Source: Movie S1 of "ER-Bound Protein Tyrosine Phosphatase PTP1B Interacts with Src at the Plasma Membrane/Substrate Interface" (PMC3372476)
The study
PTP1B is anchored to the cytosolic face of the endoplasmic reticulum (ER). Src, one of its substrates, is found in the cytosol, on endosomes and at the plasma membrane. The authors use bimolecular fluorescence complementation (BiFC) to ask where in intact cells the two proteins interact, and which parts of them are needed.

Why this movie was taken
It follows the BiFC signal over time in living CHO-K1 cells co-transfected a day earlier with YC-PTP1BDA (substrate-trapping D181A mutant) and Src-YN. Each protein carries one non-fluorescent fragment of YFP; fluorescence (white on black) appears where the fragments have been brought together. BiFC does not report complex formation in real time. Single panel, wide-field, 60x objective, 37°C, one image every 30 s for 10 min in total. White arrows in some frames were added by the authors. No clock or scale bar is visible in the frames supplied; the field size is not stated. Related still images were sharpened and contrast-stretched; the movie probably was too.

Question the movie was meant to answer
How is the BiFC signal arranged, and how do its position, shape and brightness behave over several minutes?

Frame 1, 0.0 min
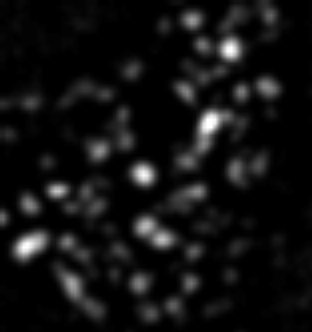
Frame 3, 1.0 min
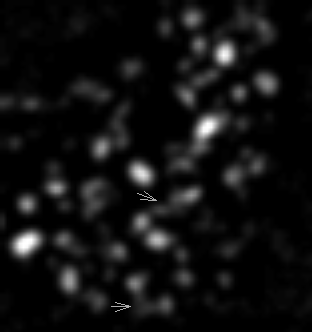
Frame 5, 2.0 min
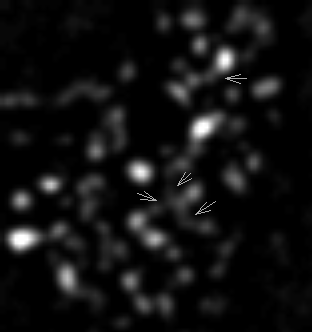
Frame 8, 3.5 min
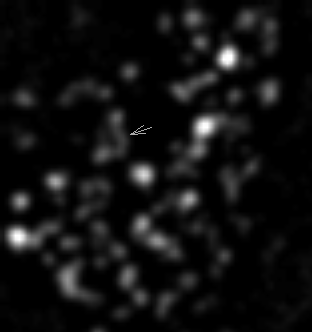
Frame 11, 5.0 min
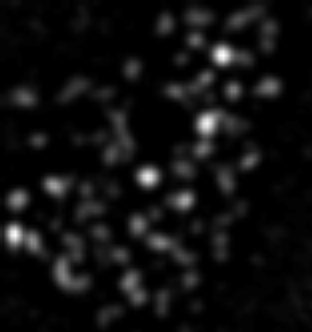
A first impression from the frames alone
Strong sites stay concentrated although strands appear to join them to dimmer membrane. Seen: several of the strongest puncta survive all 9.5 min, while strands touch them for one to several frames without levelling the difference. The edge anchor keeps its contrast with the companion that lies against it from about 3.0 min. Known: a freely diffusing ER membrane protein should even out over a continuous tubule within seconds to tens of seconds, and the rate quoted in the summary for the trapping mutant gives the same expectation. Inference: complexes are held at the sites by Src's own membrane anchor bridging to an apposed membrane, by clustering, or by a barrier at the neck. Because rejoined YFP is nearly irreversible, each complex may itself act as a staple between ER and a Src-bearing membrane, so BiFC could stabilise or create the sites. Alternatively, sites and strands only overlap in projection.

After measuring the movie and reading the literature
Bright contact spots persist beside dim membrane strands
In one movie, five followed bright spots marking where two proteins have met last nearly ten minutes beside dimmer strands, but two of the five fade by 40-50%, and the movie cannot show that spots and strands are joined or that molecules are held there.

The tests that would settle retention (FRAP or photoactivation of a site, an ER marker, a z-stack) cannot be run on this movie, and it is a single movie with no companion. What follows concerns five sites in one field.

PTP1B sits in the ER; Src is partly at the plasma membrane; BiFC marks where they have met. Seen: 5 of 5 strong sites can be followed for 20 frames, and their contrast to surround does not fall. But 2 of 5, the top and central sites, lose 40-50% of display intensity. The edge site's ratio to its companion drops from 4.0 to 1.9 over frames 7-11 and then holds at 2.1-3.0, so it did not simply keep its contrast.

The joining is not established. With a Gaussian spot the dip between edge site and companion exceeded the no-bridge value in 8 of 12 frames; with a spot profile measured from the movie it fell below in 12 of 12. Contact by strands is as common at random positions, and stronger than chance at 1 of 5 sites.

Across 57 bridged pairs the brightness ratio did not shrink detectably more than in 27 unbridged ones (p=0.32). A planted 10% levelling per frame was found; 5% was missed, and the estimate itself leans towards levelling (33 of 57 shrink). So only brisk levelling of display brightness is excluded, not slow levelling or molecular exchange.

The step to retention is untested. Diffusion equalises concentration per membrane area, not brightness per blurred spot, and reversible local binding keeps a site bright. The same mutant elsewhere accumulates at cell contacts with residence under 10 s, though it also has an immobile fraction of 0.28 in the ER. Blur subtraction exaggerates contrast in simulation.

The source already gives confined puncta, splitting, and restriction at ER tips facing membrane Src. Its raw traces show one punctum unchanged and one sharing its label. PTP1B-DA makes puncta without BiFC, and calnexin or YC-PTP1B puncta stay on ventral membranes without it, so BiFC is not needed to create sites. WT PTP1B looks smoother, which goes against geometry alone and points to substrate trapping.

Commitment (inference): contact sites with trapping plus geometry, about 60%; complexes held for minutes, 20%; blur or projection alone, 10%; staple creation, 5%; neck barrier, 5%. Left as new: only whether BiFC prolongs contacts, untested here; the principle is published in plants.

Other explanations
1. Individual complexes held for minutes by Src in the facing membrane, about 20%. For: SrcT-YN removes ventral BiFC; immobile fraction 0.28 for DA in ER. Against: no turnover measurement; accumulation elsewhere coexists with <10 s residence.
2. No real join, only blur or projection, as the whole explanation about 10%; likely for some contacts. For: no bridge needed at the edge pair in 12 of 12 frames with the measured profile; contacts as common as chance. Against: 8 of 12 frames exceed the Gaussian no-bridge value; authors see connecting tubules (Fig S3J); elongated forms change coherently.
3. BiFC staple creates the sites, about 5%. For: BiFC pairs of one integral and one peripheral protein make ER-PM tethers in plants. Against: calnexin puncta remain on ventral membranes, YC-PTP1B puncta remain with SrcT-YN and no BiFC, PTP1B-DA puncta form without BiFC. Merely prolonging sites is untested and overlaps with rival 1.
4. Barrier at a tubule neck, about 5%; no test for or against.

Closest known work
Nearest: PMC3372476 (source, opened): same movie; reports confined puncta and tip-restricted interaction. Left as new: only the comparison with diffusion and the staple idea, both untested. PMC3360045 (opened, passages): same D/A mutant, FRAP, Deff 0.070 um2/s in ER, immobile fraction 0.28, residence <10 s at contacts; differs in cell-cell contacts, GFP fusions, no BiFC. PMC6547045 (opened, passages): BiFC pairs create artificial ER-PM tethers in Nicotiana; same principle as the staple; other proteins and kingdom; no match for PTP1B or Src. PMC11236710 (opened, passages): PTP1B-D181A/EGFR BiFC with contact marker MAPPER; other partner. PMC5906596, PMC5988678: split-GFP contact reporters, not opened, openings only.

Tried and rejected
Gaussian no-bridge model: gave 8 of 12 above expectation; replaced by a measured spot profile, which gave 0 of 12; both reported, since the answer depends on the profile. Frame-level pair counts repeated per distinct pair because frames are not independent. Opposed changes of site and surround as a sign of exchange: no site showed it (rho -0.22 to 0.53, 5 sites). Two-Gaussian split before frame 6: unstable. Random-position contact test: saturates near 100%, shows lack of specificity, not absence of joins. Drift: up to about 8 px cumulative, about 3 px or less per frame, so tracking was frame to frame.

